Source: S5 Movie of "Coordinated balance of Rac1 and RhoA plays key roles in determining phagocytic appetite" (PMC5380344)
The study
The authors use FRET biosensors, live imaging and phagocytosis assays to ask how the small GTPases Rac1 and RhoA behave in phagocytes taking up apoptotic cells. The main model is L/Stab-2 cells: L cells stably expressing stabilin-2, a receptor for phosphatidylserine.

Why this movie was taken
It is part of the basic description of Rac1 activity in phagocytes given excess apoptotic mouse thymocytes (death induced with dexamethasone). An L/Stab-2 cell expresses the membrane-targeted biosensor Raichu-Rac1. Colour is the FRET/CFP ratio in eight steps from blue (low Rac1 activity) to red (high); the display is intensity-modulated, so brightness follows probe signal. Thymocytes do not carry the probe. Single panel, no printed clock or scale bar. Related whole-field movies have 30 s between frames; the interval here is not stated. The paper measured three regions of interest in this experiment, but they are not marked in the frames supplied.

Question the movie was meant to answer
Does Rac1 activity change over time in a phagocyte exposed to apoptotic cells, and how do different regions of the cell compare?

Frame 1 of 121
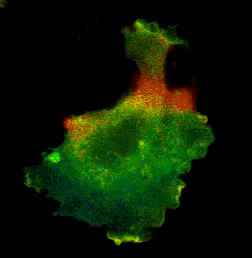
The cell is an L fibroblast made into a phagocyte by stabilin-2, which binds phosphatidylserine exposed on apoptotic thymocytes. In engulfing cells generally, receptor engagement leads exchange factors to load Rac1 with GTP, and Rac1 then drives Arp2/3-dependent actin assembly that pushes membrane around the target; GAPs switch it off again. In Raichu-Rac1, GTP-loaded Rac1 folds onto a PAK-derived binding domain and raises FRET, so the ratio reports the local balance of activation and inactivation at the membrane. The experiment asks whether this balance shifts over time, and whether it does so differently across the cell.

Rac1 activity is already uneven. The cell is widely spread, with a broad lobed body joined by a neck to a ruffled extension. The ratio is highest at the base of the neck, the adjoining shoulder and one flank, intermediate across the body, and lowest in the flat lamella opposite. Narrow elevated rims mark several lobes of the margin, fitting Rac1-driven protrusion. The dimmer oval in the body is probably the nucleus, where a membrane probe is sparse.

Unlabelled thymocytes cannot be identified, so the hot neck may be a contact site or pre-existing polarity. Its diffuse, blocky border also leaves room for a ratio artefact.

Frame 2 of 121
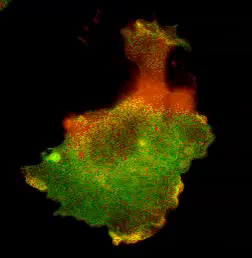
Rac1 activity appears to rise across the whole cell within one frame interval, while its spatial order stays the same. The opposite lamella, previously lowest, moves up to the intermediate range, the perinuclear body and ruffled extension rise further, and the neck base and shoulder remain highest. A real rise on this scale would mean that exchange-factor activation is outrunning GAPs well beyond any single contact site.

Caution is needed, because the cell fragment at the corner of the field also rises and the ratio is noisier. In the same study, a cell given fresh thymocytes also jumps in ratio over its first interval, so a step like this does not need apoptotic targets. The cell may be responding to the addition itself, but a field-wide change in focus or in the balance of the FRET and CFP channels would look similar.

The margin gives better local evidence: the raised rims broaden at the side lobe and along the lamella's far edge, where membrane has filled small notches. Rac1-driven actin assembly is probably extending these edges, though no engulfment cup is identifiable.

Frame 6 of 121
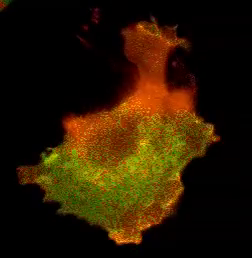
The cell keeps Rac1 shifting toward its active state over most of its surface, and it is building new edge as it does so. Along the lamella's side margin, two separate ruffles merge as membrane fills the notch between them, leaving one smooth convex front backed by a broad band of raised activity. Rac1 and Arp2/3-driven actin are probably spreading sideways along this edge. A narrow lobe on the opposite flank and a small tip on the side lobe also push outward, while the far tip of the lamella narrows, so protrusion is selective. No thymocyte-shaped cup appears.

The central lamella remains lowest. The ruffled extension climbs toward the neck's level, and the overall rise slows. The dim nuclear region and corner fragment rise too, so background offset may contribute.

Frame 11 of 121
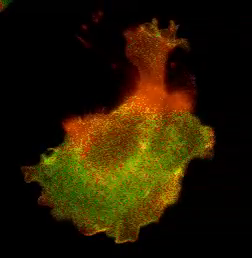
The cell has stopped gaining Rac1 activity overall and is redistributing its protrusions. The lamella and nuclear surround slip back toward lower ratios, and so, more weakly, does the ruffled extension, while the neck base and shoulder stay high. GAPs have probably caught up with exchange factors over much of the membrane, so the early rise looks transient, although the decline is modest and the ratio noisy.

At the edge, the lamella fills the notched margin beside its far tip with a new protrusion that carries a thin raised rim, while the tip itself loses its strong signal. The side lobe broadens from a point into a rounded front, and the narrow opposite lobe shortens. The merged front I described earlier did not last as an advancing edge: it draws back slightly despite a persistent Rac1-active band, so active Rac1 alone does not guarantee net advance. Adhesion or RhoA-driven contraction may decide the outcome. No engulfment cup can be identified.

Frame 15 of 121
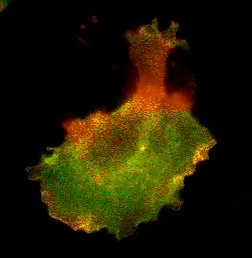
The cell is confining active Rac1 to a few stretches of edge while the lamella behind them keeps sliding toward the inactive state. Only part of each active stretch moves outward. The side lobe gives up its rounded front: its upper shoulder draws back while Rac1 activity concentrates into a compact patch at its lower corner, and membrane fills the notch between this corner and the merged front. On the opposite side of the lamella, small lobes join into a continuous convex edge with its own active patch.

The merged front's broad band thins as its lower corner puts out a small, hooked ruffle with little elevation in ratio. The far tip loses signal and shortens, and the narrow opposite lobe shortens further. Local exchange-factor activity against a background of GAP-driven decline would fit. The compact side-lobe patch could be a folded ruffle or an early thymocyte contact; its probe-rich brightness favours stacked membrane, but neither is proven. The neck base stays high, so its state is independent of these edge cycles.

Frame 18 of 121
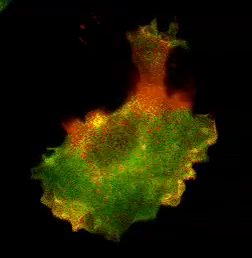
The cell is running Rac1 as short-lived edge pulses. The side lobe's compact active patch breaks up among several scalloped ruffles, which weakens the thymocyte-contact reading. Its withdrawn shoulder sends out a broad, thin lobe toward the neck, with raised Rac1 only at the rim. The hooked ruffle fills into a squared lobe, where elevated ratio appears first as a narrow rim, then as a wider band after its advance has largely stopped. Rac1 activation also lags protrusion in other fibroblasts, so it may be reinforcing edges already built. On the opposite side of the lamella, the active band widens inward while its edge turns jagged without clear advance.

On the hot flank, a rounded bump steadily brightens without a clear rise in ratio. Probe-bearing membrane is probably piling up there, by folding or perhaps around a thymocyte.

The distal extension and lamella keep losing activity while the neck base stays high. The corner fragment drops too, so some of this decline may be field-wide.

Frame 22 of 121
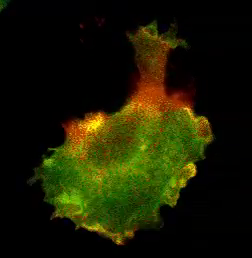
The cell moves its Rac1-active edge along the lamella rather than keeping one front switched on. Where the active band had widened inward on the side opposite the side lobe, it first condenses into a patch. The patch then drops to a low ratio while staying bright, and the edge in front of it retracts. Membrane remains stacked there after Rac1 has turned over, probably as a ruffle folding back; its new curved ridge could be a closing ruffle or macropinosome, but no thymocyte is identifiable.

Next to it, the fading far tip revives. Membrane fills the margin at low ratio, then gains a thin active rim that thickens into a band, again fitting Rac1 activation that follows protrusion.

The thin lobe near the neck shrinks back as its ratio rises, so active Rac1 also accompanies withdrawal. Side ruffles condense into one bright, active bump, while the squared lobe loses activity. The hot flank's bright bump elongates inward, favouring folded membrane over a discrete cup. The neck base remains high.

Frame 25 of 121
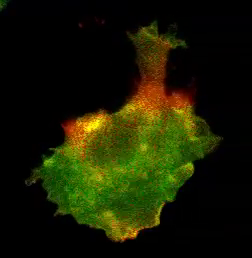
The cell dismantles its spent ruffles and shifts Rac1 activity to the lamella's far tip. The stacked, low-ratio membrane beside the tip fades and its curved ridge disappears, which favours a ruffle flattening back into the sheet over a closing macropinosome. The neighbouring active band leaves most of its margin, widens inward and contracts into a compact patch at the tip, while the vacated edge stays smooth and low.

On the tip's other side, faint new membrane at low ratio fills in, then gains a thin active rim after its advance has stopped. This supports Rac1 activation following protrusion.

Near the neck, the withdrawn active lobe briefly shows a ring-like outline, then opens into a thin, low-ratio fan, leaving raised activity at its base. An unfolding ruffle fits better than a thymocyte cup, although brief contact remains possible. The side ruffles lose activity as the squared lobe retracts. The neck base and flank remain high, and the shoulder brightens.

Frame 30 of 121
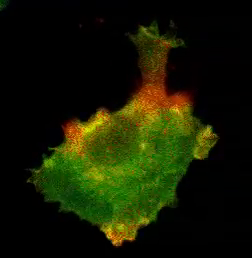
The cell runs the thin fan below the neck through a whole ruffle cycle. The fan rounds out at low ratio, gains a thin Rac1-active rim as its advance ends, then folds back while activity spreads inward, becoming a compact, bright patch with a sharp inner border. This again fits Rac1 activation following protrusion and persisting during withdrawal. Stacked membrane explains the brightness, but thickness alone should not raise a single-chain probe's ratio, so activation is probably real. No round thymocyte outline appears.

Lower along this margin, the side bump loses activity and retreats into the sheet. New low-ratio membrane fills the notch beside the tip's active rim. The rim then withdraws toward the tip, where activity concentrates as a small knob pushes out. Spent and active edges thus coexist.

On the hot flank, the piled membrane thins to a narrow ridge, which again favours an unfolding ruffle over an engulfment cup. The neck base stays high, still independent of these cycles.

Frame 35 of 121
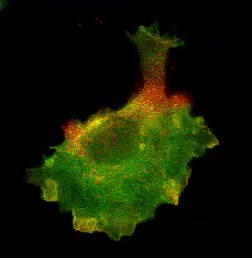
The cell gives up its single active front at the far tip and starts three new ruffle cycles around the lamella. The tip's ratio falls back toward the lamella's level and its edge draws in slightly. Meanwhile thin membrane extends from the lower side margin, from below the narrow opposite lobe and from the notch beside the tip. Each extension gains a Rac1-active rim, then becomes a brighter patch within a few frames. This repeats the earlier order, with protrusion preceding widespread activation, and suggests that exchange factors, actin and GAPs form a locally excitable circuit.

The side-margin patch briefly looks rounded and outlined, like a cup around a small target, but then collapses into a wedge as thin membrane spreads beyond it. That favours a folding ruffle over stable engulfment. Below the neck, the compact patch reopens into a low-ratio sheet, leaving activity mainly at its outer corner, so recently active membrane can protrude again.

On the hot flank, the smaller bump loses its raised ratio, while the neck base stays high.

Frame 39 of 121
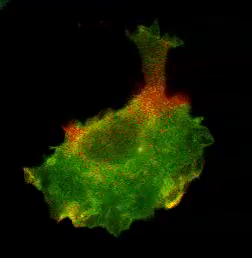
The cell finishes the three ruffle cycles that had just begun and restarts protrusion beside each spent patch, so Rac1 activity is relayed to neighbouring edge. Below the narrow opposite lobe, the patch fades into the sheet within a few frames as thin membrane spreads past it. That new margin gains an active rim, which later thickens along the lobe's outer edge.

Beside the far tip, the active patch folds inward and becomes compact and bright. Its inner part drops in ratio first while the edge stays active, then it breaks up as low-ratio membrane fills the adjoining notch. GAPs probably switch Rac1 off first in the older, withdrawn membrane.

On the lower side margin, the wedge reorganises into an active arc around a dimmer interior. This could be a curled ruffle or an early cup; one frame cannot decide. Next to it, membrane fills the notch toward the neck. The sheet below the neck loses its active corner and draws in.

The hot flank's ridge disappears, as expected for unfolding membrane, while the neck base remains high.

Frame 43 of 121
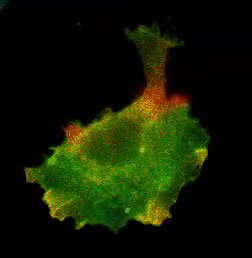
The cell resolves the lower side-margin arc as a travelling ruffle. The arc opens as thin membrane spreads past it, and Rac1 activity reappears farther along the margin, first around a rounded, veil-like fold, then as a compact patch that broadens. The inner membrane it leaves behind stays bright but drops to a low ratio. The active fold re-forms farther along the edge as an open patch and leaves no round target where the arc stood, so a ruffle fits better than a cup, although an unlabelled target could be missed. Local Rac1 activation is probably spreading sideways into recovered edge while GAPs quench the older membrane.

The same relay runs beside the far tip: the broken patch shrinks to a small point, and new membrane toward the narrow opposite lobe fills out and becomes a broad active patch. Near the neck, the freshly filled margin loses most of its rim and contracts into a small, bright active patch at the junction with the withdrawing sheet, resembling earlier folding ruffles.

A small, round, low-ratio body persists in the lamella, perhaps an endocytic vesicle or a fold; it is not identifiable as a thymocyte. The neck base stays high.

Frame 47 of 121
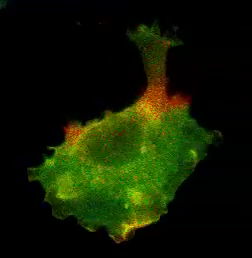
The cell sends its spent ruffles inward and builds fresh edge outside them, so active Rac1 returns at the margin as it declines in the older membrane. Beside the far tip, the broad patch leaves the edge and becomes compact. It stays bright while its ratio falls, and thin, low-ratio membrane spreads beyond it. The lower side-margin patch first swells inward, then separates into a fading inner part and a narrow active rim, which extends toward the tip as the intervening notch fills. Retrograde actin flow probably carries the folded membrane back while GAPs inactivate its Rac1. Macropinocytosis is also possible, but no closed vesicle is resolved.

Near the neck, the small patch shrinks and loses activity, and the sheet beside it extends a thin, ring-like loop at low ratio. A curled ruffle is likelier, but a thymocyte contact cannot be excluded. The neck base stays high.

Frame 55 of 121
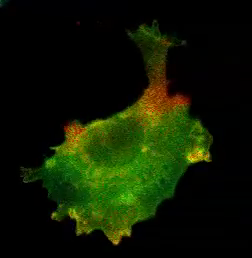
The cell gives its strongest engulfment-like response so far at the margin below the neck. The ring-like loop fills into a rounded disc, and its Rac1 activity rises as it fills, first most clearly along its rim. Membrane wrapping a thymocyte would look like this, so contact is more plausible here than at earlier ruffles. The disc soon opens into an irregular veil, though, and activity collects in a compact patch at its lower corner. That fits a collapsing ruffle or an abandoned cup better than completed uptake.

At the far tip, the active band leaves the side margin, which draws back at low ratio, and relays into the freshly filled notch. This front then retracts into points that stay active, again showing that Rac1 activity outlasts advance. Beside it, the older inward-moving patch disperses and the thin membrane beyond withdraws, leaving the lamella's least active zone; GAPs probably dominate there. The narrow opposite lobe lengthens at low ratio, while the neck base and flank stay high.

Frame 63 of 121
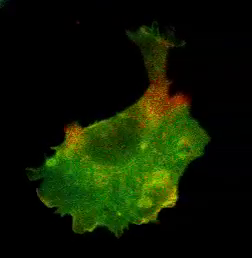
The cell switches Rac1 back on where it had been quiet. The low-ratio side margin first extends two thin lobes, each gains a narrow Rac1-active rim, and the rims thicken into bands as the lobes merge. Activity then swells inward into a broad, rounded patch with a dimmer interior, which soon divides into an inner part and an active edge. Recovery after GAP-driven inactivation, followed by renewed actin-led protrusion, would explain this. The rounded patch could be a large folding ruffle or an early cup around a thymocyte; its quick rearrangement favours the ruffle.

Below the neck, the disc's active patch moves inward and fades, while the veil flattens into a low-ratio sheet. That weakens the engulfment reading, although the faint ring-like remnant could be a vesicle.

The far tip loses activity and withdraws slightly. The least active zone below the narrow opposite lobe grows new membrane with a thin active rim, so low Rac1 there was temporary. The neck base is still the most active region, but it is not constant: the strongly active zone around it has shrunk steadily to about a quarter of its area at the early peak.

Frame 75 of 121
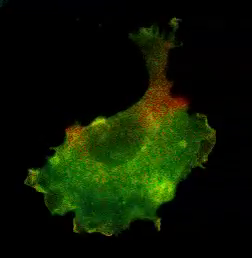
The cell restarts protrusion almost all the way around the lamella, and the Rac1-active edges run out of step with one another. Below the narrow opposite lobe, the active rim widens into a patch. It then looks like a ring, because its inner part moves inward and fades while thin membrane spreads outside it behind a new active rim. This resembles a cup, but the rim shrinks to two corner spots and fades, so a ruffle relay fits better than uptake.

The far tip first sends out a narrow spike at low ratio, then broader membrane with a thin active rim. Below the neck, an active ridge condenses before a wide veil opens beyond it and gains its own rim. The lower side-margin patch rounds up, stays bright as its ratio falls, and its edge withdraws, consistent with GAPs outlasting exchange-factor input. The ruffled extension pushes out a thin stalk with a small head that brightens, so protrusion has restarted there too.

A bright bump with modestly raised ratio returns on the concave edge beside the nucleus, where membrane had piled up before. Recurrence at one place favours a fold, though thymocyte contact is possible. The neck base and hot flank remain the most active regions as their strongly active areas keep shrinking.

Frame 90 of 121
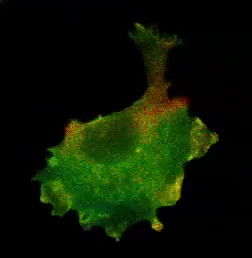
The cell repeats its ruffle cycle at the margin below the neck, this time with the clearest handover between old and new edge. The veil's rim thickens into a Rac1-active band and travels inward as a sharply outlined arc, then fades into the sheet. Retrograde actin flow probably carries the fold back while GAPs quench its Rac1. Meanwhile thin, low-ratio membrane spreads outside it and gains an active tip, which becomes a ring around a dim interior and then a filled patch of raised activity.

The ring resembles a phagocytic cup, but a similar ring-to-disc sequence ended here earlier in a collapsing veil. Recurrent ruffling is therefore likelier, although repeated thymocyte contact remains possible. On the extension, the stalk's head swells into a round, Rac1-active knob, opens and is gone by about frame 83, again without clear cargo.

The lower side-margin patch disperses and its edge goes quiet, before new membrane gains a thin active rim that broadens into a patch. The bump beside the nucleus flattens away, favouring a fold. At frame 88 the ratio drops across the whole cell in one interval and mostly recovers by frame 90. Such a synchronous step is more likely an imaging change than Rac1 turnover. The neck base and shoulder remain the most active, in a smaller zone.

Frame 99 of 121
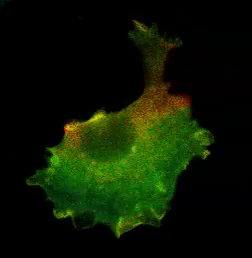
The cell makes its cleanest cup-shaped structure so far at the lower side margin, then clears it within a few frames. The active patch hollows into a round disc with a thin Rac1-active rim and a dimmer interior. The disc then collapses, leaving a bright, low-ratio remnant that shrinks inward while the margin draws smooth and quiet. Rac1 shutting off as a cup closes would look like this, and in other phagocytes GAPs do so late in engulfment. A folding circular ruffle fits equally well, because no enclosed target remains visible.

Between this margin and the far tip, the small active knob widens into a lobe with an active rim and dim centre, then opens into a broad edge that fills the notch. Below the neck, the ring-like structure loses activity and withdraws, leaving two small knobs, so completed uptake looks unlikely there.

The bump beside the nucleus returns with raised Rac1, so this edge can reactivate. The neck base stays high.

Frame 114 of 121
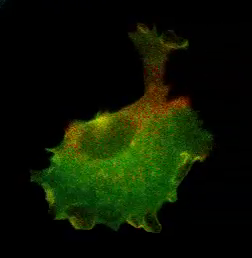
The cell rebuilds a cup-shaped structure at the lower side margin it had just cleared, then loses it again. The quiet edge first gains a small active corner. Thin membrane grows out around it, and the lobe opens into a disc with a thick Rac1-active rim and dim interior. The rim thins as the disc elongates, and most of it flattens back, leaving a small knob and activity nearer the neck. Repetition at one site with no enclosed body favours recurrent circular ruffling over uptake, although aborted cups around a thymocyte would look similar.

The ruffled extension makes the movie's most target-like cup. From about frame 103, a concave band at its tip cradles a rounded outline roughly a quarter of the nucleus's length across. The band's ratio rises, and by frames 108-111 thin membrane arches over the outline. A small apoptotic body held in a cup is plausible and lasts longer here than at other sites, but a looped ruffle cannot be excluded because thymocytes are unlabelled.

Beside the far tip, a bright active arc curls into a patch and disperses, while a slender spike thickens and is replaced by rimmed lobes. Below the neck, the knobs lose activity and a broad low-ratio sheet fills out. The neck base stays highest, though the earlier ratio-artefact caveat remains.

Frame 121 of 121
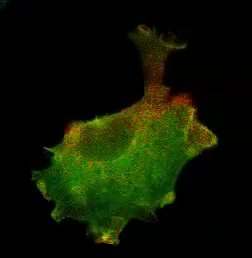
The cell ends the movie still cycling Rac1 at its edge, with no completed engulfment. Below the neck, the low-ratio sheet gains a thin Rac1-active rim that thickens into a band along the whole front. The band then breaks up: one part becomes a ridge lying inside the margin, and the rest marks an angular lobe whose interior also rises, so activation again spreads after the membrane is already out.

Below the narrow opposite lobe, an active rim swells into a patch that moves inward and fades over several frames, while new membrane outside it acquires its own active rim. Retrograde actin flow with GAP-driven inactivation fits. At the far tip, one rimmed lobe flattens as its neighbour's active fold shifts sideways into a new protrusion. The lower side margin smooths out, leaving one active knob.

The bump beside the nucleus fades again. On the extension, the concave band keeps cradling the rounded outline to the last frame, while the thin membrane over it weakens, so this possible cup neither closes visibly nor withdraws. Ratio also creeps up across the cell, so the long decline has partly reversed. Rac1 activity thus pulses at the margins and stays highest at the neck base. Without visible thymocytes, neither pattern can be tied to uptake.

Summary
Stabilin-2 on this fibroblast can bind phosphatidylserine on apoptotic thymocytes. In other cells it signals through GULP1 and ELMO/DOCK180 toward Rac1 (PMC6723754), and Rac inactivation is needed to finish engulfing large targets (PMC4634337). The interval is not stated; 30 s is likely, because the matching 121-frame RhoA movie peaks at frame 20, close to the 10 min the authors report.

Rac1 ratio rose cell-wide over frames 1–6, then fell for most of the movie to a low near frame 90 and recovered slightly. From about frame 15 the lamella worked in local cycles. Thin membrane extended at low ratio, gained a Rac1-active rim, thickened into a patch, then folded inward or flattened as activity fell. Neighbouring edge often restarted. Cup-like rings or discs formed below the neck (43–55, 75–90), below the narrow opposite lobe (63–75) and at the lower side margin (90–114), but came apart without visible cargo. The best cup candidate, at the extension's tip, cradled a rounded outline from about frame 103 to the end. The neck base and shoulder kept the highest ratio, but their strongly active zone shrank from frame 6 onward, to about a fifth by frame 75.

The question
The movie answers partly. Rac1 activity changes with time and differs by region: peripheral edges pulse out of step (compare frames 18, 39, 63 and 121), the central lamella stays lower, and the neck base and shoulder stay highest while declining. The early global rise is less certain: the corner fragment rises too, and a one-frame dip at frame 88 shows that the whole ratio can shift at once.

It does not show that thymocytes cause these changes. The paper's cell with fresh thymocytes also jumps in ratio at its first interval (then falls back within several intervals), keeps a high-ratio concave edge and makes Rac1-active ruffles. Thymocytes are unlabelled, no uptake is confirmed, and there is no period without them. The paper's regions are unmarked, and one cell cannot establish a general pattern.

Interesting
1. Rac1 activity at the lamella's edge follows protrusion: ratio peaks about 4 frames after the fastest advance (correlation 0.64), near full extension, and retraction follows. Peaks after membrane velocity are known in other cells (PMC10297213), whereas in another study edge Rac1 switches off at once on retraction (PMC4766498). Rac1 may reinforce or end protrusions rather than start them. I am fairly sure of the order, not the cause; thin edges give noisy ratios. Local optogenetic Rac1 control, with and without thymocytes, would test it.

2. Folded membrane often stays bright and moves inward as its ratio drops. Retrograde flow may carry it while GAPs inactivate Rac1; macropinocytosis or failed cups are alternatives. The pattern is fairly clear, its cause uncertain. Fluorescent dextran, pH-sensitive labelled thymocytes, an actin marker and GAP knockdown would separate these, and would show whether the extension's cup holds a target.

3. The hot shoulder and flank have diffuse high-ratio borders, and faint high-ratio specks lie away from the cell, mainly in frames 2–30. Thymocyte autofluorescence or background error could inflate the ratio; real sustained Rac1 signalling is also possible. My confidence is low. Brightfield imaging, probe-free cells and a binding-dead Raichu mutant would decide.

